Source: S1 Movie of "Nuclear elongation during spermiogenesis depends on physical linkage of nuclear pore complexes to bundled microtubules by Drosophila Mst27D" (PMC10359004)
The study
The authors examine how the round nucleus of an early spermatid is reshaped into a needle during sperm development in the fruit fly. They focus on Mst27D, a testis-specific protein with sequence similarity to the microtubule-binding protein EB1, and on nuclear pore complexes, the channels through the nuclear envelope.

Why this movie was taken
It is part of the basic description of where the two proteins are during sperm development, in cells without a Mst27D mutation or drug treatment. Cysts (groups of connected germ cells) were released from dissected testes and filmed live at 25 °C. EGFP-Nup358 (green) marks a nuclear pore protein; Mst27D-mCherry (magenta) marks Mst27D. Both come from transgenes under their own gene control sequences. Single panel; each frame is a maximum intensity projection of a z-stack, one every 2 min, for about 2 h 36 min, starting at the onset of anaphase II in a few secondary spermatocytes. Clock is h:min:sec; scale label 3 µm.

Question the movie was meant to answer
Where are the two proteins as cells leave the second meiotic division and become early round spermatids, and does either distribution change over time?

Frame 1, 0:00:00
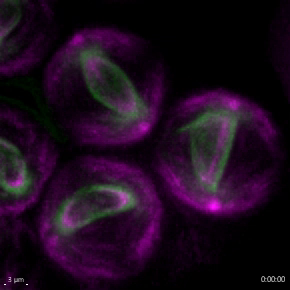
These are fly male germ cells finishing meiosis. Secondary spermatocytes within a cyst divide nearly in step, and each should yield two haploid spermatids whose round nuclei are much later reshaped into needles. In other work on fly spermatocytes, the first division is not fully open: membranes keep surrounding the spindle as a spindle envelope, on which the pore scaffold protein Nup107 remains (PMC5004606); how pore proteins behave in the second division is less well described. EGFP-Nup358 follows a component of the pore's cytoplasmic side; Mst27D-mCherry follows a protein whose EB1-like sequence suggests microtubule binding. The movie asks whether the two stay apart or come together as division gives way to the early spermatid.

At anaphase II onset, the three fully visible cells are still round and unfurrowed. Nup358 outlines an elongated, tapering spindle envelope rather than two nuclei, so it is probably associated with the enclosing membranes, not necessarily with intact pores. Mst27D is concentrated in spots just beyond the envelope tips, clearest in two cells, where the centrosomes should lie. It also forms fibrous arcs beneath the cortex, probably astral microtubules, and streaks or caps inside the envelope, probably spindle fibres; chromosomes are unlabelled, so their separation cannot be seen directly. Mst27D therefore largely follows the microtubule apparatus, with Nup358 on its membrane boundary.

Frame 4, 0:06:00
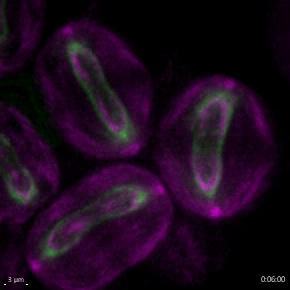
The secondary spermatocytes have moved into spindle elongation, probably anaphase B, in which antiparallel microtubules slide apart and push the poles outward. In the two cells where both polar Mst27D spots can be tracked, the spots separate by about 3 µm in projection. The cells stretch into ovals along the same axis, most clearly the lowest one, which now shows a distinct spot at each pole. The change is under way by 0:04; the 0:02 image repeats 0:00, so its exact start is hidden.

The spindle envelope lengthens with the spindle, and its middle narrows into a waist, deepest in the lowest cell and only slight in the rightmost, so the cells are not perfectly in step. The two lobes probably prefigure the daughter nuclei, but no cleavage furrow is evident yet.

Nup358 becomes enriched at the envelope tips facing the centrosomes in two cells. This could be gathered membrane or early recruitment, and does not show pore reassembly. Mst27D lines the inside of each lobe, probably on spindle microtubules, still separate from the Nup358 rim.

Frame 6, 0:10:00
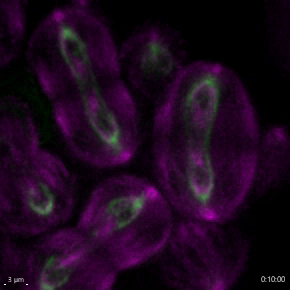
The germ cells have begun cytokinesis. In the lowest cell a furrow appears by 0:08 and is deep by 0:10, the upper-left cell has a shallow one by 0:10, and the rightmost cell is elongated but not clearly furrowed. Each furrow forms across the spindle midzone. In other work on fly spermatocytes, central-spindle and peripheral microtubules position the contractile ring. Mst27D is brighter along the cortex flanking the upper-left furrow, probably on such peripheral bundles.

The spindles are still elongating, with polar spots about 2–3 µm farther apart in the two uncut cells. Inside the lobes, Mst27D shifts from the polar ends toward the midzone, leaving dim centres that are probably chromatin. This fits microtubules being rebuilt into a central spindle, seen as streaks running into the furrow of the lowest cell.

There, Nup358 now outlines two separate compact lobes and is faint between them, so daughter envelopes are probably forming. In the other two cells, the Nup358 outline still joins the lobes. Nup358 remains enriched toward the centrosomes.

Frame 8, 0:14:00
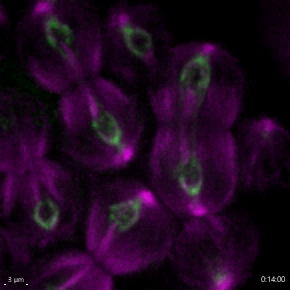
The germ cells are pinching apart while each half closes an envelope around its own nucleus. The furrows of the lowest and upper-left cells have narrowed to slender necks, and the rightmost cell now has a clear furrow. Its polar spots, like the upper-left cell's, are about 2 µm farther apart. Mst27D-marked bundles converge on the necks from the cortex and from each nucleus, probably as the contractile ring gathers peripheral and central-spindle microtubules. Mst27D is dim at the midplane itself, perhaps because the antiparallel overlap binds it poorly.

In the left-hand cell, Nup358 goes from a cup open toward the midzone to a closed ring. In the upper-left cell the tube joining the lobes has gone, and in the rightmost it has faded to faint strands. Nuclear sealing therefore seems to finish on the midzone side, where spindle microtubules had been in the way. Most interiors lose Mst27D, while the centrosomal spots brighten, notably in the lowest cell. Ring closure still does not prove that pores are assembled.

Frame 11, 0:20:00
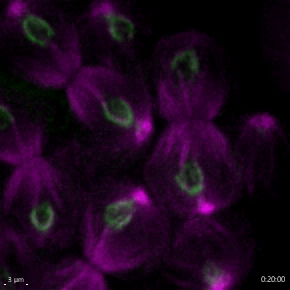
The spermatid pairs are finishing the two processes begun earlier: the furrow is closing and the envelopes are sealing. In the rightmost cell the furrow goes from roughly 10 to 6 µm wide, and the last Nup358 strands across its midzone disappear by 0:18; the 0:16 image repeats 0:14, so neither change can be timed more closely. Its nuclei still lag: the upper Nup358 rim is ragged on the midzone side and the lower one angular. In the upper-left cell the tapered tail toward the neck is gone and both nuclei have smooth oval rims; the lowest cell's nucleus has also rounded.

Nup358 loses its centrosome-facing enrichment in the upper-left pair and becomes more even, probably as membrane and pore components redistribute around the closed envelope. Mst27D fibres now form broader fans toward the necks, with fewer sharp streaks from the nuclei, which suggests the central spindle is loosening. Mst27D remains strongest at most centrosomes. Faint Mst27D also touches some Nup358 rims, but projection overlap could explain this, so nuclear-pore association is not yet established.

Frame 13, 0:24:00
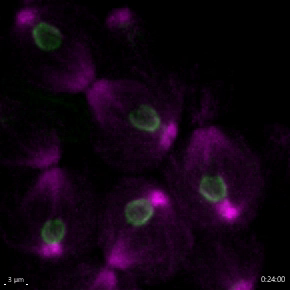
The young spermatids are beginning to lose their division microtubules while their new nuclei finish rounding up. At 0:22 Mst27D forms long fans and streaks from the necks toward the nuclei; at 0:24 these are dimmer and mostly shorter wedges on either side of each neck, although streaks still reach the nucleus in the left-hand pair. Central-spindle and peripheral microtubules are probably starting to shorten or disassemble. The wedges stay separated by a dim midplane. Other work shows that fly germ cells keep ring canals here instead of separating fully.

Nup358 now forms smooth, nearly round rims. The rightmost pair's lower nucleus, still ragged at 0:22, has largely closed on its midzone side, catching up with its neighbours. Mst27D patches lie close to or against most nuclei on the side away from the neck, probably marking centrosome-associated microtubules near the envelope. In the rightmost cell, thin Mst27D streaks run from the patch to the nucleus, not yet showing binding to pores.

The field and focus shift abruptly after 0:22 and both proteins dim by about 40% together. The suddenness of the fan loss, the upper partner's disappearance and the patch newly visible in the left-hand cell are therefore not reliable biological changes.

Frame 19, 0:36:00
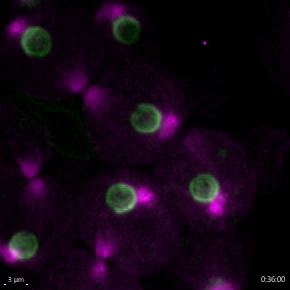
The sister cells are becoming early round spermatids: division microtubules are nearly gone, and nuclei are swelling into spheres. Mst27D still forms streaked wedges at 0:28, but by 0:32 most have condensed into paired compact spots flanking the necks, with few cytoplasmic fibres left. Remaining midbody-like bundles probably mark maturing ring canals. The rightmost cell's wedge fades strongly, although its neck may lie out of view.

Nuclei grow from roughly 3.3–3.6 to 4 µm, probably through import and membrane addition. Not every rim was complete at 0:24: the central spermatid's Nup358 rim keeps a notch facing the neck, which has narrowed but is still present at 0:36.

Centrosomal Mst27D persists and comes to abut most nuclei; in three of the four cells that can be followed, the centres draw 0.2–0.9 µm closer although the nuclei are swelling. This may be early centriole–nucleus attachment: in other live fly spermatids most centrioles lie within 0.5 µm of the nucleus by 45 min after meiosis (PMC13142455). By 0:32 fainter Mst27D also reaches from the patch along the adjoining envelope as short arms, clearest in the central cells. Microtubules growing around the nucleus are the likeliest carrier, though association with pores would look the same.

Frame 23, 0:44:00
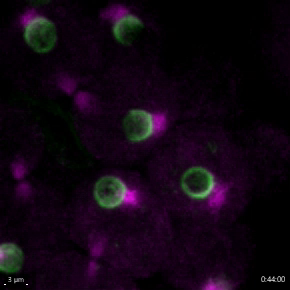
The early spermatids are losing the last of their division microtubules while the centrosome takes a broad hold on the nucleus. Mst27D fades at the necks, most strongly in the lowest pair after 0:40, and the rightmost cell's residual wedge nearly disappears. The unequal loss argues against bleaching alone, so midbody-like bundles are probably still disassembling.

Centrosomal Mst27D also dims in some cells, but it now sends thin arms along the envelope that clasp the near half of the nucleus, clearest in the upper central spermatid by 0:44, with a finer arc on the rightmost nucleus. These are probably microtubules that guide or anchor docking. In the upper central spermatid the patch presses against a flattened nuclear side, with centres about 0.5 µm closer although the nucleus has grown. Most measurable nuclei reach about 4.3 µm, consistent with continued import.

Nup358 is uneven on the same axis: the three central rims are two to three times brighter facing Mst27D than opposite it, and the nucleus at the top edge opens from about 0:42 on the side away from its patch. Limited z-coverage could exaggerate that one gap, but the shared direction suggests pores are beginning to polarise. The small notch in the upper central rim closes by about 0:42.

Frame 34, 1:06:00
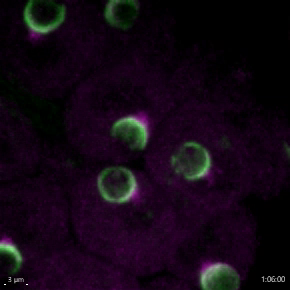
The early spermatids are polarising their nuclear envelopes: Nup358 becomes confined to the side facing the centrosome. The rightmost rim breaks opposite its Mst27D patch from 0:50, and between 0:54 and 0:58 the upper central ring loses its far side and becomes a cap; the lowest central nucleus keeps a nearly complete ring. The gaps lie opposite Mst27D in differently oriented cells, so partial z-coverage cannot easily explain them all. As the upper central far side empties, that nucleus keeps its total Nup358 signal to within about 10%, so pores are probably moving within the membrane, perhaps pulled or anchored by microtubules, more than being lost. In other fly work, pores also gather on the centriole side of round spermatid nuclei (PMC13142455). Complete nuclei reach about 5 µm, so import and membrane growth continue.

Mst27D at the necks is essentially gone by 0:56, and centrosomal patches shrink against the envelope. The Mst27D arms now form a thin arc along most of the Nup358-positive rim, bright near the centrosome and faint beyond it; on the upper central nucleus it covers the whole cap. The two proteins thus share the cap as it forms, without proof of binding. The upper-left patch travels around its nucleus, so that nucleus or cell may be rotating. Mst27D-poor cytoplasmic areas near several patches are probably assembling mitochondria (the nebenkern).

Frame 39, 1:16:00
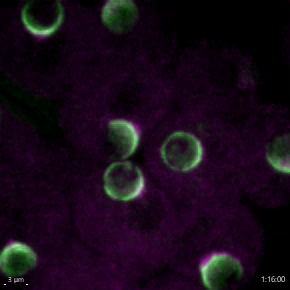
The early spermatids now carry Mst27D along the Nup358-rich envelope as an arc, not only at the centrosome. In the two central cells and the upper-left one, the patches flatten or shrink while the arc remains on the neighbouring Nup358 rim. In the lower-right cell Mst27D forms a broad crescent along the cap. In the nucleus to the right of the central pair a faint Mst27D line follows almost the entire rim. This extends far beyond a point contact, so projection explains it poorly. Binding to pore proteins is plausible, though a microtubule layer along the envelope would look similar.

Nup358 stays polarised: the upper central cap turns together with its Mst27D, and the lower-right nucleus now shows a Nup358-poor region opposite its crescent. The nucleus to the right of the central pair instead regains a nearly complete ring by 1:16 as its patch disappears from the edge. Rotation could turn its gap out of profile, so that gap alone was weak evidence of lasting polarity; refilling is also possible. Fully visible nuclei reach about 5.4 µm, growing about as fast as before.

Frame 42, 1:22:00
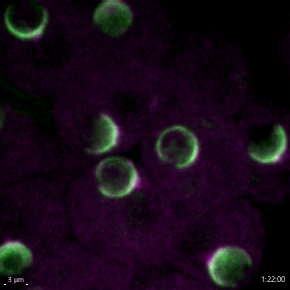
The early spermatids keep Nup358 polarised towards Mst27D, and the extent of the Nup358 cap still differs between nuclei. The upper central cap stays about half a circumference wide as it turns slightly with its Mst27D, and the nucleus entering fully at the right edge also has a Nup358 cap with Mst27D on it, opposite a clear Nup358-poor region. Polarity is therefore common, though not uniform.

The nucleus beside the central pair reopens a gap in its Nup358 rim after 1:20, on the side away from its brighter arc. Rotation bringing a pore-poor patch back into profile is the likeliest cause, since pores would have to clear locally within minutes otherwise.

Mst27D still lines the Nup358 arcs faintly from end to end, while its brightest part changes shape: the lower-right crescent narrows to a bright patch by 1:18 and the lower central cell regains a distinct protruding focus. That focus is probably the centrosomal patch seen from changing angles, so its shape says little about how much Mst27D is on the envelope. Nuclear size barely changes over these six minutes.

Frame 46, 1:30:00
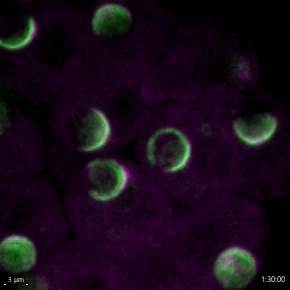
The early spermatids now look stably polarised: Nup358 and its associated Mst27D turn together as one unit. At the right edge, cap and Mst27D swing clockwise by a few tens of degrees, while the upper-left pair turns the opposite way, so drift of the whole cyst cannot explain both. In the lower-right nucleus, Mst27D moves from the edge onto the face as the Nup358-poor notch disappears, leaving a filled disc. This is probably the same cap seen nearly end-on, with its centrosomal attachment turning too.

The lower central nucleus changes more substantively. Its nearly complete Nup358 ring opens from about 1:24 into a wide gap by 1:30, opposite an Mst27D focus that stays in profile. Pores may therefore still be clearing from that side, although rotation of an uneven cap around the Mst27D axis could do the same.

The bright Mst27D focus thins on the upper central cap but still protrudes in the lower one, while a fainter arc continues along both caps, so the envelope layer persists whatever the focus does. Nuclei keep growing slowly, to about 5.5–5.8 µm.

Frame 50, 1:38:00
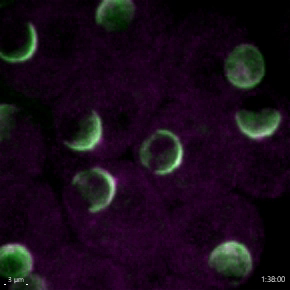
The early spermatids keep their pore-rich nuclear cap as a stable domain while each nucleus turns, with Mst27D moving along with it. In the lower-right nucleus, the filled disc gives way to a cap from about 1:34: its Mst27D-bearing face returns to the edge and a Nup358-poor region reappears opposite. This supports my earlier end-on reading and argues against pores refilling and clearing again. The upper central cap and its Mst27D turn together again. The nucleus rising into view at upper right, with Mst27D on its face, is probably another cap seen nearly end-on.

The nucleus beside the central pair remains a laggard: its weaker Nup358 arm fades and broadens beside the gap, so pores may still be clearing there, although tilt could contribute.

In the lower central cell, Mst27D still protrudes at 1:36 but lies flatter along the cap by 1:38. This concerns the centrosomal focus, which has flattened and protruded before; the fainter Mst27D layer continues along the caps throughout.

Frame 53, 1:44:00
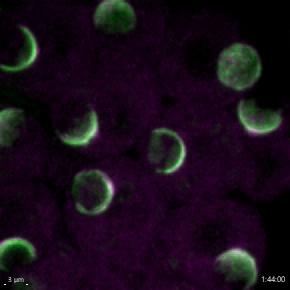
The early spermatids keep their polarised envelopes, and more nuclei now show the Nup358 cap in profile. The lower-left nucleus changes from a filled disc to a cap with Mst27D on its rim, probably by turning. In the nucleus beside the central pair, the weak Nup358 arm loses its rim outline and becomes a faint patch, so this laggard looks more cap-like. Pore clearing is plausible, but tilt is not excluded.

The lower central nucleus does the opposite: its wide gap closes into a thin-sided ring after 1:42, while Mst27D stays in profile. Rotation of an uneven cap around the Mst27D axis probably explains this, and may have contributed to the opening at 1:30. The 1:42 image repeats 1:40, which leaves the speed uncertain.

There, a bright Mst27D overlap extends along the Nup358 arc and a thin Mst27D line follows even the weak side of the ring. The upper central focus protrudes and then flattens again, above an unbroken fainter layer along its cap. A rounded Mst27D-poor area beside the lower-right cap is clearer, probably the nebenkern.

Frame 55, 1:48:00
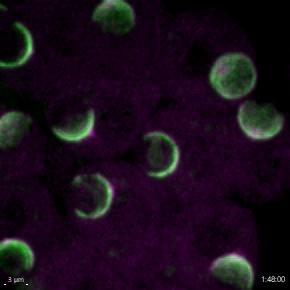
The early spermatids keep their pore-rich caps while the nuclei go on turning, and two neighbours show this in opposite directions. In the upper-right nucleus, Mst27D moves from the face toward one edge and Nup358 thins on the opposite side, so the cap is probably swinging out of the end-on view, as I inferred earlier. In the nucleus below it, Mst27D moves from the edge onto the face while the Nup358-poor notch becomes shallower, so that cap is probably tilting toward the viewer. Pore refilling would not explain the matching Mst27D shifts.

The lower central ring reopens into a wide gap opposite Mst27D within four minutes, again favouring rotation of an uneven cap over pore clearing. In the nucleus beside the central pair, the faint Nup358 patch now lies further inside an open C, so it is probably a tongue of pores on the upper or lower face.

The Mst27D focus contracts to a shorter patch in the lower central cell and protrudes again in the upper central one. The fainter Mst27D layer stays on both caps, so it is the centrosomal focus, not the cap-wide association, that keeps changing.

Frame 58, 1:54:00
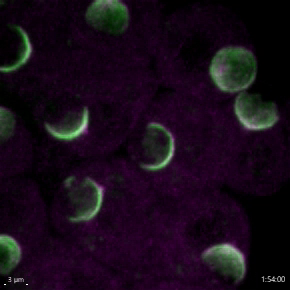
The early spermatids keep the Nup358-rich cap facing Mst27D, but the edges of some caps are uneven. In the lower central nucleus, the Mst27D focus swings about 25° counterclockwise after 1:50 and protrudes again, while the weak upper Nup358 arm breaks, leaving a small island that hardly turns with it. Tilt of a ragged cap could produce this, but my rotation-only reading is less secure: local pore clearing, or pores left behind by the main cap, are also possible.

In the nucleus beside the central pair, the inner Nup358 tongue broadens into a faint sheet joined to the arc, consistent with a tilted cap seen partly face-on. The right-hand nucleus's notch deepens again as Mst27D shifts back toward the rim, favouring rocking over refilling.

In the upper-right, right-hand and lower-right cells, Mst27D-poor cytoplasm lies on the cap side. If this is the nebenkern, nuclear pores, centriole and mitochondria probably share one polarity axis. Mst27D goes on lining the caps, faintly beyond its focus.

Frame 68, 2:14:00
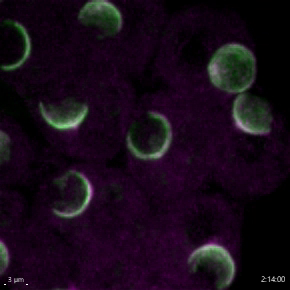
The early spermatids keep their Nup358-rich caps facing Mst27D, and Mst27D lines those caps from end to end. In the nucleus beside the central pair, the layer is clear along much of the lower rim by 2:10 and persists at 2:14; in the lower central nucleus the focus flattens as the rest of the arc brightens relative to Nup358. Mst27D may be binding pores or pore-linked microtubules. The focus has flattened and returned before, but the fainter layer beneath it has not disappeared.

The upper central cap and its Mst27D turn clockwise together. The right-hand nucleus fills to a disc by 2:04, then becomes a cap with Mst27D at its lower-left rim, again consistent with rocking.

The nucleus beside the central pair changes from an open C to a nearly complete, dark-centred ring from about 2:04. Tilt is likely, though an end-on cap should look filled unless the stack misses its face; pore redistribution remains possible.

The lower central island repeatedly rejoins its arc and becomes an inward tongue, so I overstated separation: it is probably a ragged cap edge.

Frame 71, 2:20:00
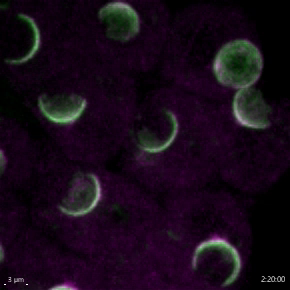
The early spermatids keep a Nup358-rich cap, and the changes here mostly show nuclei presenting that cap from new angles. Beside the central pair, the nearly complete ring lasts to 2:18, with a gap at its top. By 2:20 its whole left arm has gone, leaving an arc plus a faint sheet. So fast a reversal favours tilt, and makes the pore redistribution I left open at 2:14 less likely. Over the same step, the lower central C becomes a faintly filled half-disc, while the lower-right cap loses its face to a dark centre. Altered stack coverage could contribute to both.

Mst27D follows the whole Nup358 arc in the lower central and right-hand nuclei, the latter after a sharp focus at 2:16 flattens. In the lower central nucleus, faint Mst27D also covers the newly visible face, suggesting cap-wide association. The lower-right nucleus keeps a protruding focus on top of an Mst27D arc as long as its cap, so focus and layer are separate features. Binding to pores remains unproven.

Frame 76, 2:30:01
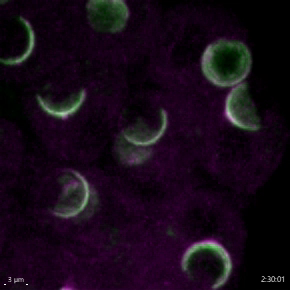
The early spermatids hold their polarised state: Nup358-rich caps still face Mst27D, and most changes reflect nuclei being viewed from new angles or depths. The upper central cap loses its faint face and becomes a thin arc with Mst27D at its apex, while the right-hand nucleus becomes a cleaner half-disc, both consistent with caps tilting into profile. The top nucleus instead fills its notch by 2:26, probably turning end-on.

The upper-right nucleus's centre darkens, partly refills, then darkens again without losing its rim, so changing stack coverage is likelier than pore clearing. By 2:30 faint nucleus-sized discs overlap the central and lower central nuclei, probably spermatids from another layer entering the stack. The faint Mst27D over the lower central face could therefore belong to a neighbour; the Mst27D arcs along the rims remain the better evidence for cap-wide association.

In the lower-right nucleus, the Mst27D focus merges into the crescent that already lines its cap, so by 2:30 the crescent looks more even.

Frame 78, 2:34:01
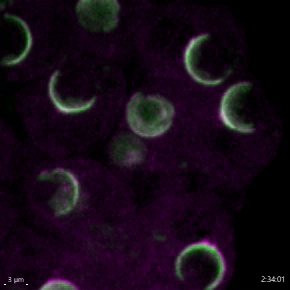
The early spermatids keep their Nup358-rich caps facing Mst27D, and two neighbouring nuclei turn in opposite senses. The upper-right nucleus passes from a dark-centred ring to a thinner one at 2:32, with Mst27D appearing at its left rim, then opens into a C by 2:34 on the side opposite Mst27D. The nucleus beside the central pair goes from an arc to a U and then to an almost filled disc, with Mst27D scattered over it. Pores would have to clear from one envelope and refill another within four minutes, so rotation is far likelier. Dark-centred rings are therefore probably end-on caps whose face lies outside the stack, which also fits the ring I left open at 2:14.

The upper central cap turns clockwise by a few tens of degrees as its Mst27D focus fades into the arc. Mst27D forms broad crescents on the upper-right and lower-left caps, but stays peaked in the lower-right one. Faint Mst27D persists over the lower central face as the overlapping disc fades, so my attribution to a neighbour at 2:30 is less secure.

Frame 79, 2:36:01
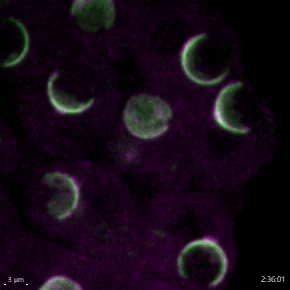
The early spermatids end the movie polarised, with Nup358-rich caps still facing Mst27D; most hardly change in this step. Beside the central pair, the nucleus fills its remaining dark centre and top gap, while a notch opens on its right side. This probably brings the cap more fully end-on, its uneven edge turning with it. Fine Mst27D signal lies across that Nup358 face, so Mst27D probably associates with much of the cap, not just the centrosomal contact. Whether it binds pores or microtubules beside them cannot be resolved here.

The faint nucleus below loses almost all its Nup358 while a Mst27D spot remains, as expected if its envelope leaves the stack before a protruding centrosomal patch. The lower-right nucleus also keeps a Mst27D peak.

Across the movie, Mst27D leaves division microtubules, persists at centrosomes and increasingly overlaps the cap, while Nup358 changes from a closed rim to a cap. No nuclear elongation is visible yet.

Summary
Finishing meiosis, these germ cells take apart their division microtubules, then rebuild and polarise their nuclei. At 0:00 Nup358 outlines the spindle envelope, while Mst27D marks centrosomes and probably astral and spindle microtubules. Spindles elongate by 0:06 and furrows form from 0:08. Daughter envelopes close mainly between 0:10 and 0:24, the last small notch closing by about 0:42. Mst27D gathers beside the necks, then fades there by 0:56, but persists at centrosomes, which come to abut the nuclei.

From about 0:32 Mst27D reaches from the centrosome along the envelope, clasping the near side of nuclei by 0:44. Nup358 rims become uneven on the same side and turn into caps facing Mst27D, first between about 0:42 and 0:58 and in slower nuclei only by about 2:00, probably because pores redistribute within the membrane. From about 1:06 a thin Mst27D layer follows nearly the whole Nup358-positive envelope, and it strengthens relative to Nup358 to the end; only its bright centrosomal focus flattens and returns. Caps and Mst27D turn together. Nuclei grow from roughly 3.5 µm to 5.5 µm by 1:22 and about 6.3 µm by the end, more slowly in the second half. They remain rounded; this polarity may prepare one side for later shaping, but no elongation is seen.

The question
Both distributions change. Nup358 moves from spindle envelope (0:00) to closed nuclear rims (0:24), then to a cap on the centrosome-facing side (from about 0:42–0:58; clear at 1:22, 1:54 and 2:36). Mst27D moves from microtubule-like structures and centrosomes (0:00–0:24) to a patch against the envelope with short arms along it (0:32–0:44), then to a layer along the Nup358 cap (from about 1:06; strongest after 2:10). Initially largely separate, they end up sharing the same nuclear cap.

The movie answers the location question clearly, but the details only partly. Projection and rotation blur cap extent, and overlap does not prove binding: a layer of microtubules beside the pores would look the same.

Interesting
1. Mst27D patches and arms contact nuclei before Nup358 caps are complete on that side. Microtubules may position pores (moderately sure of the order, unsure of cause). The centriole itself may not be needed: in mutants with few centrioles, pores still cluster on one side of abnormal nuclei (PMC7765066), and loss of pore proteins impairs centriole attachment (PMC13142455), so the dependence may run both ways. Depolymerise microtubules around 0:30, before the arms extend fully, and photoconvert a tagged pore protein to distinguish movement from selective loss.

2. Cap and Mst27D turn as a unit, neighbours sometimes in opposite senses (1:30, 2:34). Nucleus and centriole may be mechanically coupled, with motors turning them or whole cells rolling (fairly sure of co-rotation, unsure of the driver). Track cap, centriole and plasma membrane in 3D, then disrupt dynein or the linkage between nucleus and cytoskeleton.

3. Mst27D-poor cytoplasm lies on the cap side in several cells (1:54). If it is the nebenkern, mitochondria, centriole and pores share an axis (a guess about identity, and few cells). Add mitochondrial and centriole markers and measure the angles in 3D, including in mutants lacking nebenkern fusion.

